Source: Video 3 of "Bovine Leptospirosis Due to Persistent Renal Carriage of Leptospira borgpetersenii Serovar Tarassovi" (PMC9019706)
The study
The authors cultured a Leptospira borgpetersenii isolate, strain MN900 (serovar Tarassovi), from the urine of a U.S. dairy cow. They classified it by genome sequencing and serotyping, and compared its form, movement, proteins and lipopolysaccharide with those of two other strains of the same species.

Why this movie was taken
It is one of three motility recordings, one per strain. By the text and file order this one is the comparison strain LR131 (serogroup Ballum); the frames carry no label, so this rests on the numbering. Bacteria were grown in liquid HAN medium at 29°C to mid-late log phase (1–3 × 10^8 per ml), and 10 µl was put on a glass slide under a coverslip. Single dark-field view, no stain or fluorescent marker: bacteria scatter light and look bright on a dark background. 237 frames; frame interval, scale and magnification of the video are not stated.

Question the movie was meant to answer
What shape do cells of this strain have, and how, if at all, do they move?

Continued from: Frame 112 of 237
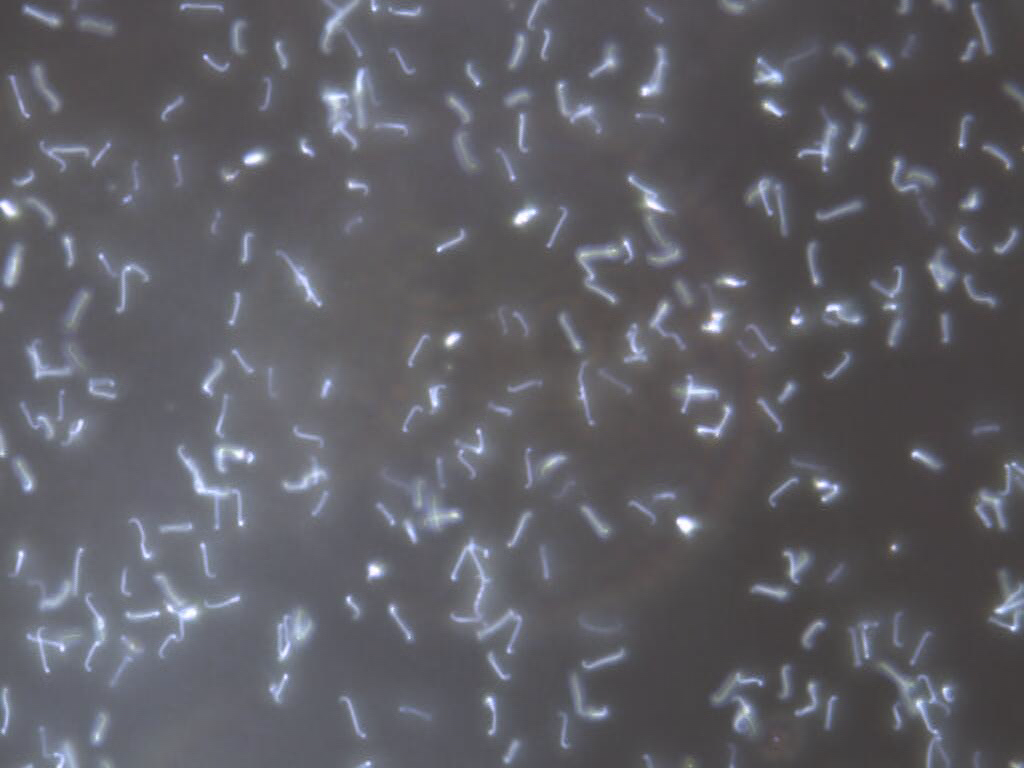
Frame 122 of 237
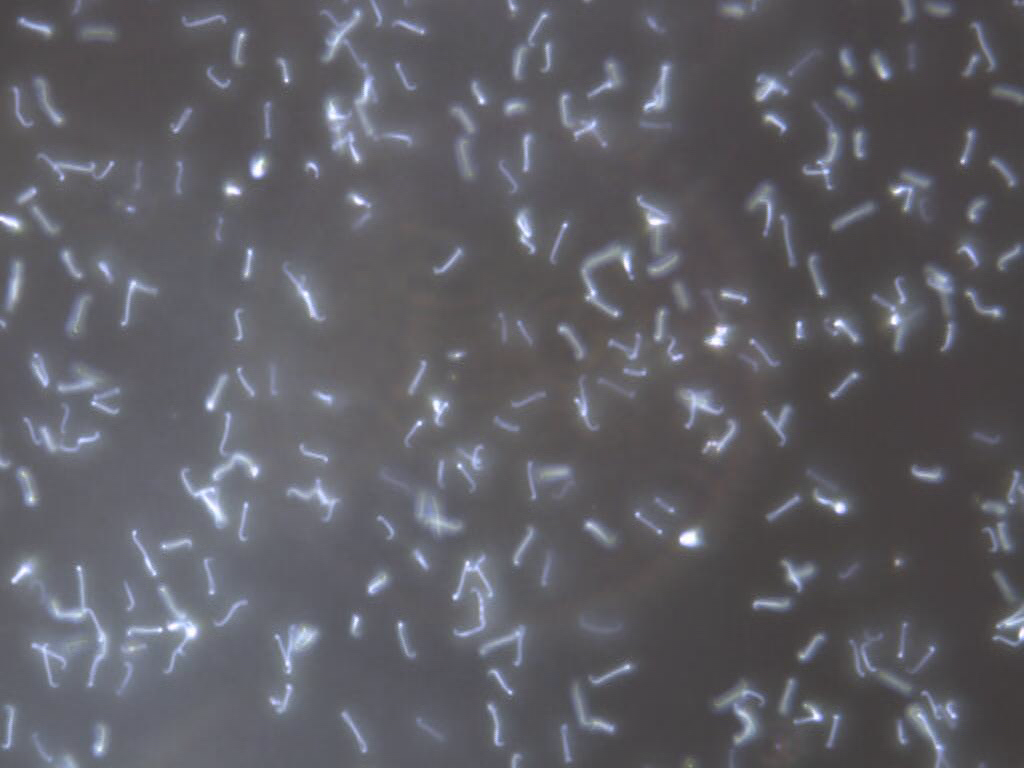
The upright straight cell that has been swimming pulls steadily away from a hooked neighbour along its own axis, covering more than twice the shared drift, a gain of about 0.3 body length. Nearby cells in similar focus, and the inert-looking speck, move only with the drift. It can be followed without a break from its earlier run, so its thrust has now lasted several intervals. The cell crossing the drift also continues, gaining about a fifth of its length and curving further. Because the two head in different directions, one faster layer of liquid cannot explain both.

Most other cells still only gyrate. One stays a compact bright spot or loop for most of the interval, then unfolds into a wavy thread in the last frames, probably swinging back into the focal plane while its end bends. A straight rod turns into a shallow cup with both ends raised, suggesting that bends hidden in the line of sight became visible, or that both poles bent. The small spot-to-hook cell alternates again, but unevenly, so its earlier hint of a fixed rhythm weakens.

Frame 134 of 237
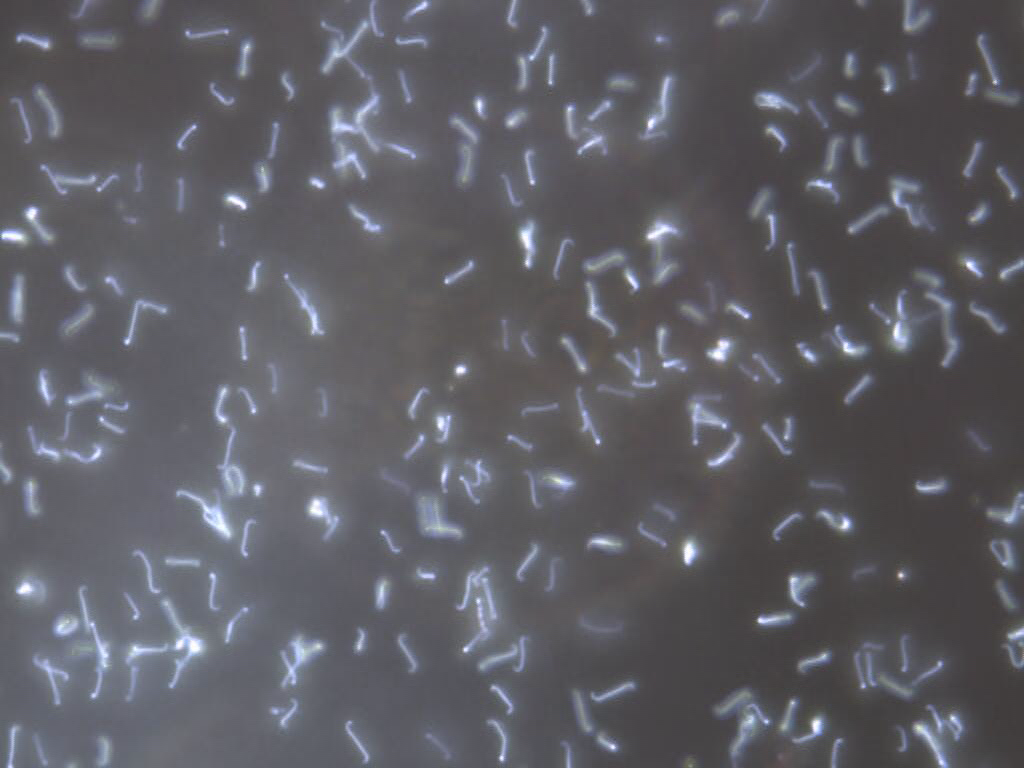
The cells keep running their flagella in place, and two neighbours show directly what the bright tips and straight outlines mean. One begins as a body with a bright knob at one end; the knob opens through a tight cup into a broad hook by mid-interval, then compacts to a bright arch again. That supports the early guess that bright tips can be hooks seen partly end-on, although changing end curvature probably contributes. Its straight neighbour gains an end hook, then an S with both ends bent, looks straighter again and finally arches.

The long upright swimmer keeps its course: relative to an adjacent similar cell and the inert-looking speck, it steadily gains about a fifth of its length along its own axis. The other swimmer goes on gliding across the drift at a similar pace, so thrust explains the pair better than one faster layer of liquid.

The wavy thread from the last note bunches into a bright spot with a tail and stays compact. An inverted-V pair separates as its sharper member drifts while its hazy partner lags, again favouring overlap over attachment.

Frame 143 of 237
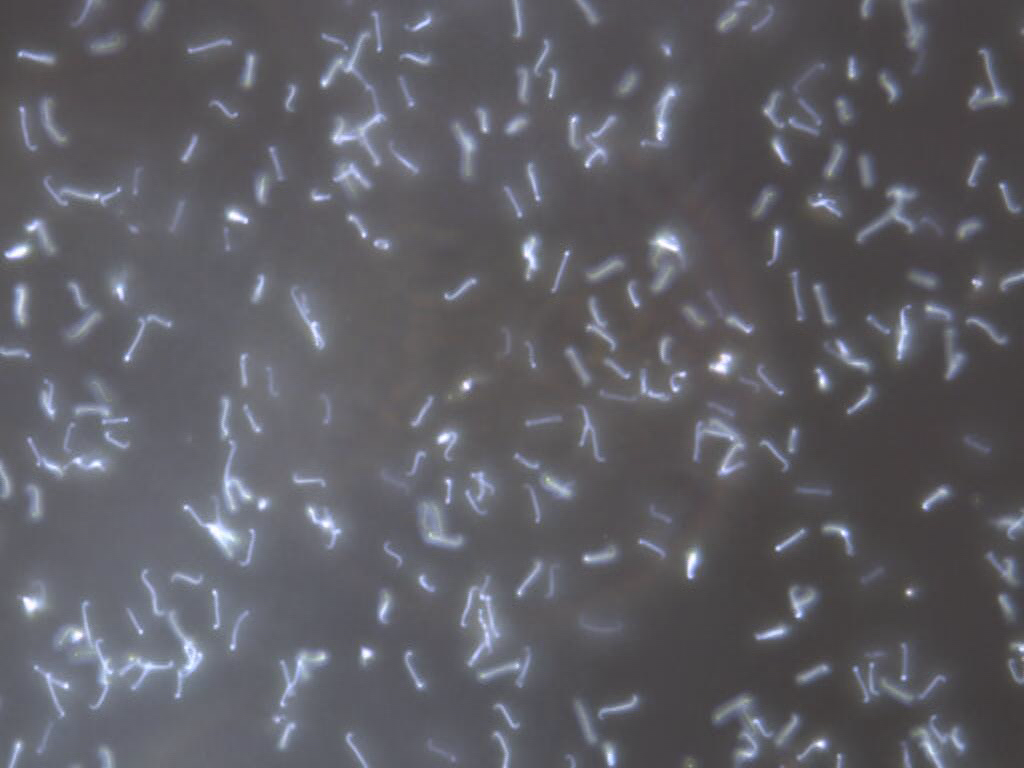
Flagellar thrust probably keeps one long straight cell swimming. Apparently the same cell as in the last note, it again gains about a quarter of its length on its similar neighbour and on the inert-looking specks, steadily and along its own axis. That persistence strengthens the case, but the neighbour is slightly hazier and the course runs nearly with the flow, so faster liquid at another depth remains possible.

Most other cells gyrate while drifting about a third of a body length. A cell with a bright terminal knob keeps it for most of the interval, then opens into an L late on, again as expected of a hooked end turning out of the line of sight. Beside it, a cell with bent ends alternates between hooked and nearly straight outlines within a frame or two. A shallow cup straightens early and then holds a tilted, rod-like outline, so its bends have rotated from view or relaxed. A bright spot lengthens into an upright rod, probably by tipping into the focal plane.

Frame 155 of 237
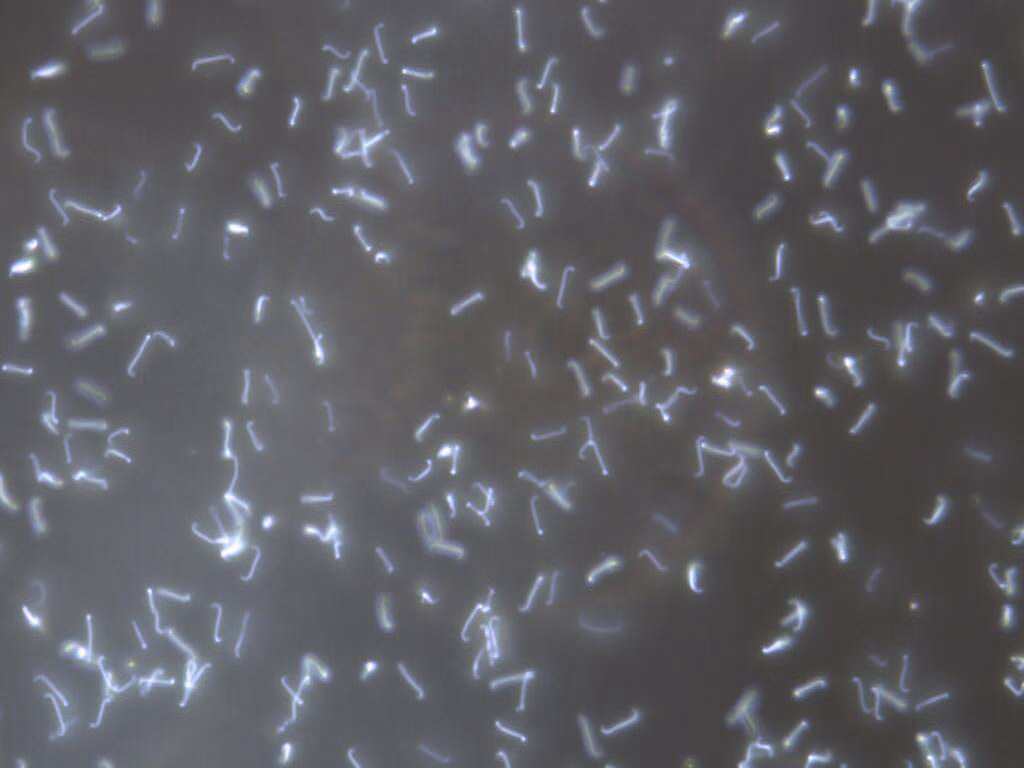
One cell probably swims across the flow. A straight, slightly hazy cell slides along its own axis by roughly half a body length, nearly at right angles to the drift carrying the inert-looking speck and the cells beside its path. Flagellar thrust explains this better than faster liquid, though its ends are too blurred to show which leads. The long upright swimmer has stopped gaining: it now lies beside its similar neighbour and moves with the drift. Its run was therefore a bout, and since the drift itself has not changed, thrust that ceased explains the stop better than a change of flow.

Most cells still gyrate in place. A tightly curled cell stays looped at first, then opens into a wave and later an extended, hooked S; because its ends spread apart, bending probably adds to rotation. A C-shaped cell goes the other way, compacting by mid-interval into a bright bundle, probably as its body tips into the line of sight. Another looks straight, gains an end hook, straightens and hooks again within about eight frames, consistent with a bent pole turning, although sparse sampling leaves the rate uncertain.

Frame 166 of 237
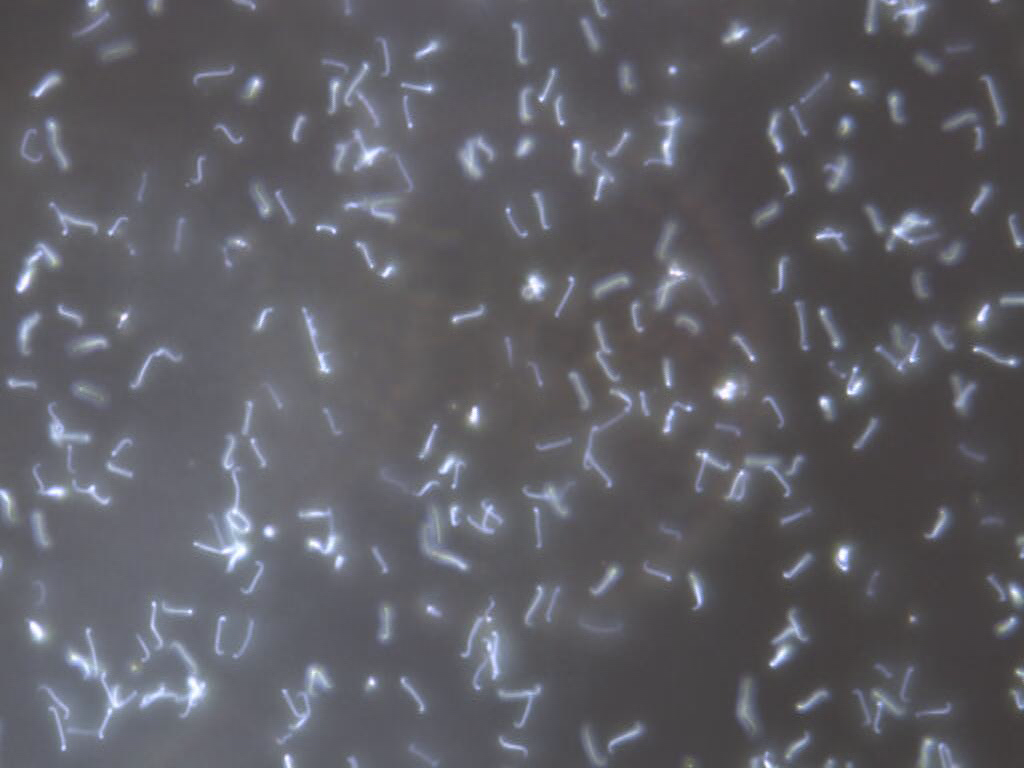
Flagellar thrust probably drives one cell a short way here. An upright, slightly hazy straight cell slides along its own axis by about twice the drift, gaining about a third of a body length and closing on the cells ahead, while a cell close by moves little. A short way off, another straight cell almost holds its place as a hooked neighbour drifts past by about a third of a body length. The first runs nearly with the flow, so faster liquid could mimic it; the second may simply lie in slower liquid, and by itself it is not evidence of swimming.

Most other cells only gyrate. One straight cell becomes S-shaped and straight again within about seven frames, as bent ends turning through the line of sight would do. A bright bar crossing hazy cells shortens steadily to a spot, probably tipping end-on; another cell stays bunched, then unfolds into a tall arch late on. An L-shaped pair comes apart, again arguing against firm attachment there.

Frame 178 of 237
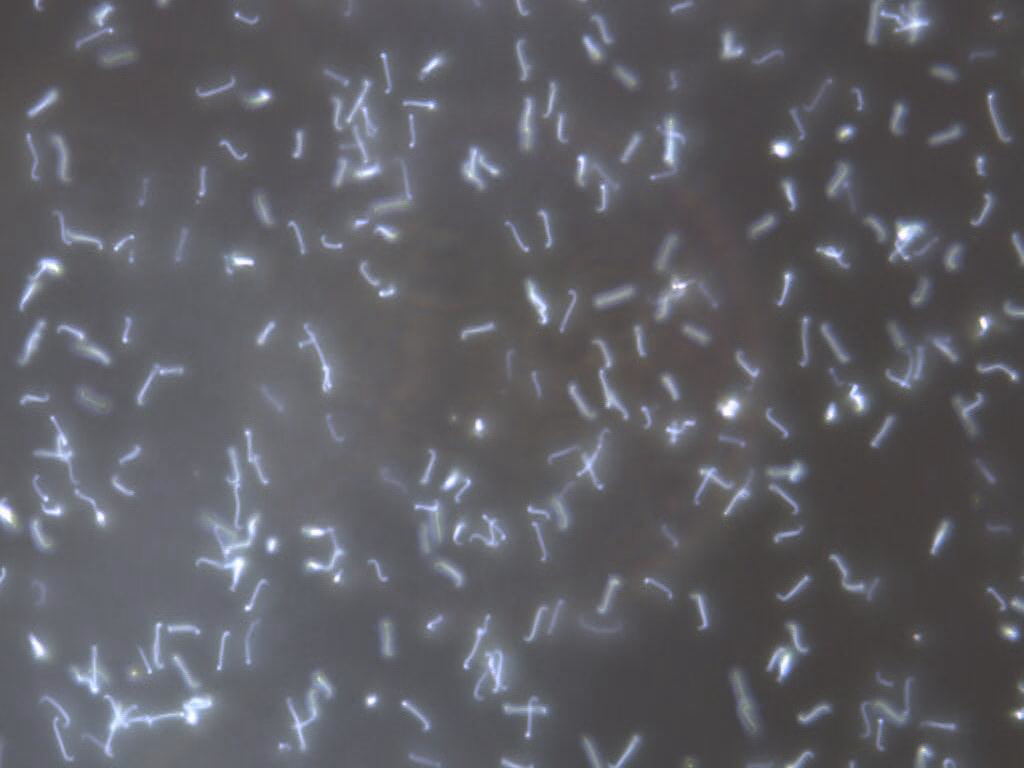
Flagellar thrust probably drives one straight cell across the shared drift. It starts as part of an apparent chain, then slides along its own axis away from its hooked neighbour. Meanwhile it crosses the cell at its other end, turning an angle into an X. Relative to the drifting inert-looking speck, it gains up to about half a body length, mostly sideways and slightly with the drift. Flow differing with depth remains possible. Clean separation at one end argues against firm attachment; a newly divided pair parting is less likely but not excluded.

A second, isolated straight cell gives firmer evidence. It gains about 0.4 body length along its own axis against and across the drift, nearly cancelling the forward drift that carries its neighbours while it moves sideways. Slower liquid alone would not give the sideways course.

Most cells still gyrate in place. One stays a compact bright body at first, shows a bent arm by mid-interval, then unfolds into a long wavy thread. Tilting into the focal plane and end bending probably both contribute. Another bright compact cell opens only in the last frames. A hazy arch becomes a straight rod early and stays so, meaning its curve turned out of view or relaxed.

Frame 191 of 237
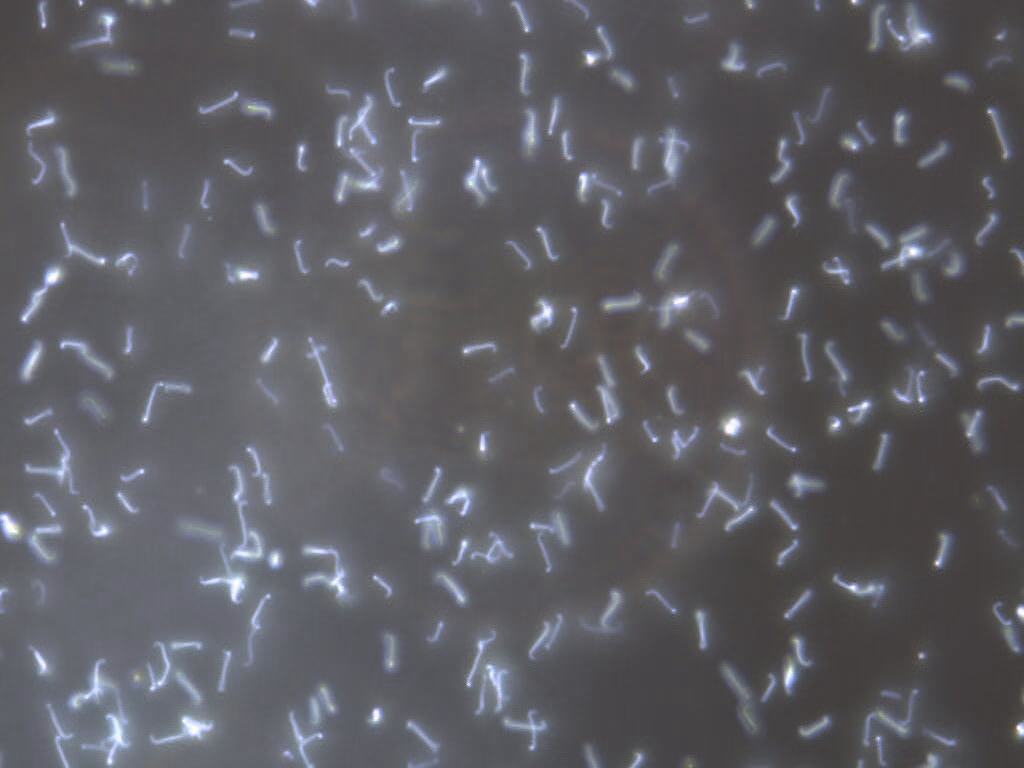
One small straight cell now swims clearly. Near two hazy cells, it slides along its own axis by roughly 0.7 body length beyond the shared drift, passing between neighbours that move only with the drift or lag it. Flagellar thrust explains this best; a faster layer of liquid is possible because it heads with the flow. In a crossed pair, a straight partner slides by about a quarter of its length and the X becomes an angle, but there depth-dependent flow would do as well.

Gyration in place continues elsewhere. One very bright, compact cell gains a tail by mid-interval and extends into a wavy thread, whereas a hooked cell (or pair) bunches into a tight tangle early and stays there. Tilting through the focal plane and end bending probably both contribute.

A faint, out-of-focus straight cell turns steadily from upright towards horizontal while almost holding its place. Since the liquid drifts by up to nearly half a body length meanwhile, the cell is either in slower liquid or swimming against the drift along its own axis; its turning could come from local shear, Brownian rotation or flagellar torque.

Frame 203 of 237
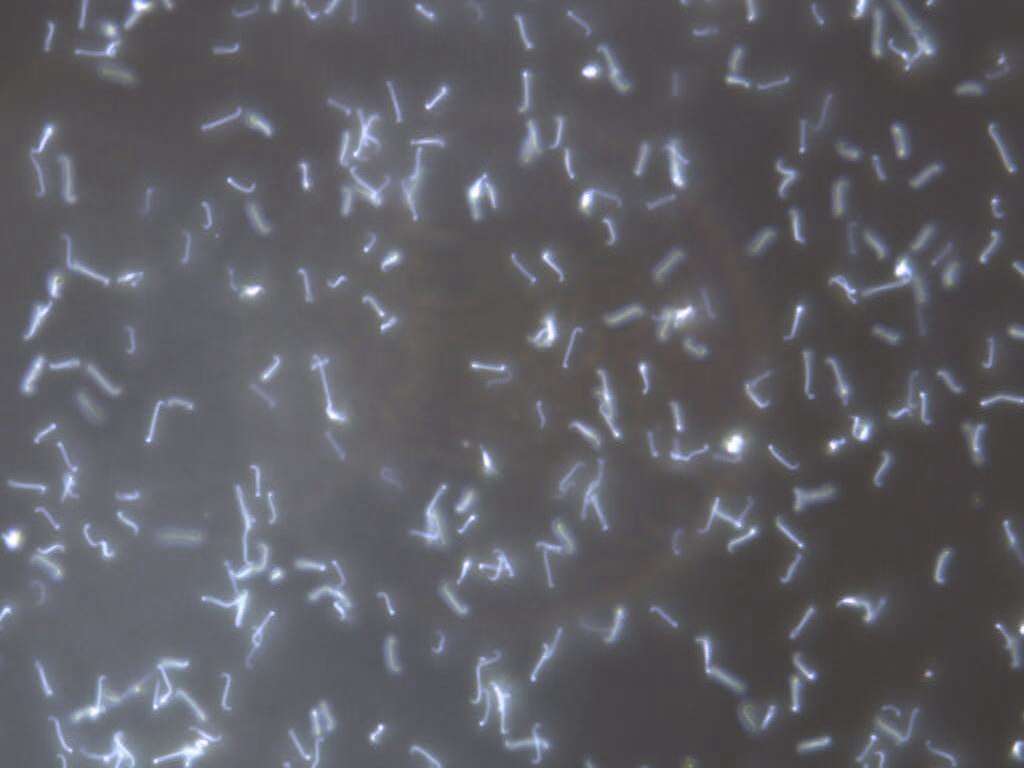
Two cells swim in different directions, driven by flagellar thrust. The small straight cell that had passed the hazy pair keeps gliding along its own axis, gaining another 0.7 body length or so on the drift. The horizontal member of a crossed group slides along its own axis by about half a body length and comes clear of its partner, while nearby cells and the inert-looking speck drift almost at right angles to that course. Flow differing with depth could mimic either alone, but would have to run both forward and sideways locally to mimic both. The clean separation also argues against firm attachment.

Most cells still reshape in place. One wavy thread folds into a bright arch, opens to a hook, is extended and wavy again after about eight frames, then folds into a bright V. That return suits rotation plus end bending, though sparse sampling could disguise a faster rate.

What looked like one long hooked cell comes apart into two straight ones, so overlapping or recently divided cells can mimic a hook. Elsewhere, an upright cell drifts into apparent end-to-end contact with a hazy one that barely moves, as expected if they lie at different depths.

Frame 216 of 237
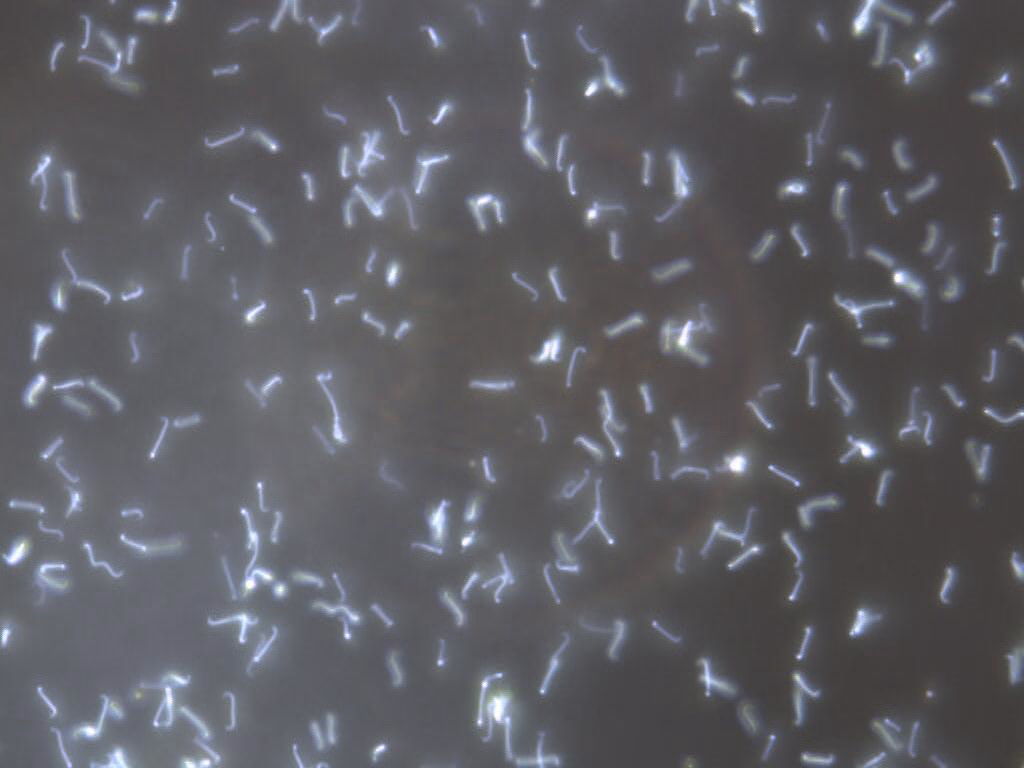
The small straight swimmer continues on the same course, gaining about 0.6 to 0.7 body length on the drift along its own axis. It has now kept this up for several intervals past neighbours that do not move with it, so flagellar thrust is the best explanation.

Most other cells reshape in place. A cell near the bright compact body alternates between S, straight and arched outlines, returning to S after about nine frames and then looking straight again. This fits bent ends turning, although sparse sampling hides the rate. A broad arched cell folds to a W early, then a loop, and ends as a compact bright body; a zigzag cell also finishes bunched up. Tilting into the line of sight and end bending probably combine.

For hazy cells, travel is less certain. One slides along its own axis by about 0.4 body length, across the drift carrying the inert-looking speck, and turns with its heading as a swimmer would. But a second hazy cell shifts the same way obliquely to its axis, so sideways flow at their depth may explain both. An L-shaped pair becomes an X because its hazy member does not keep pace with the upright one, again favouring overlap over attachment.

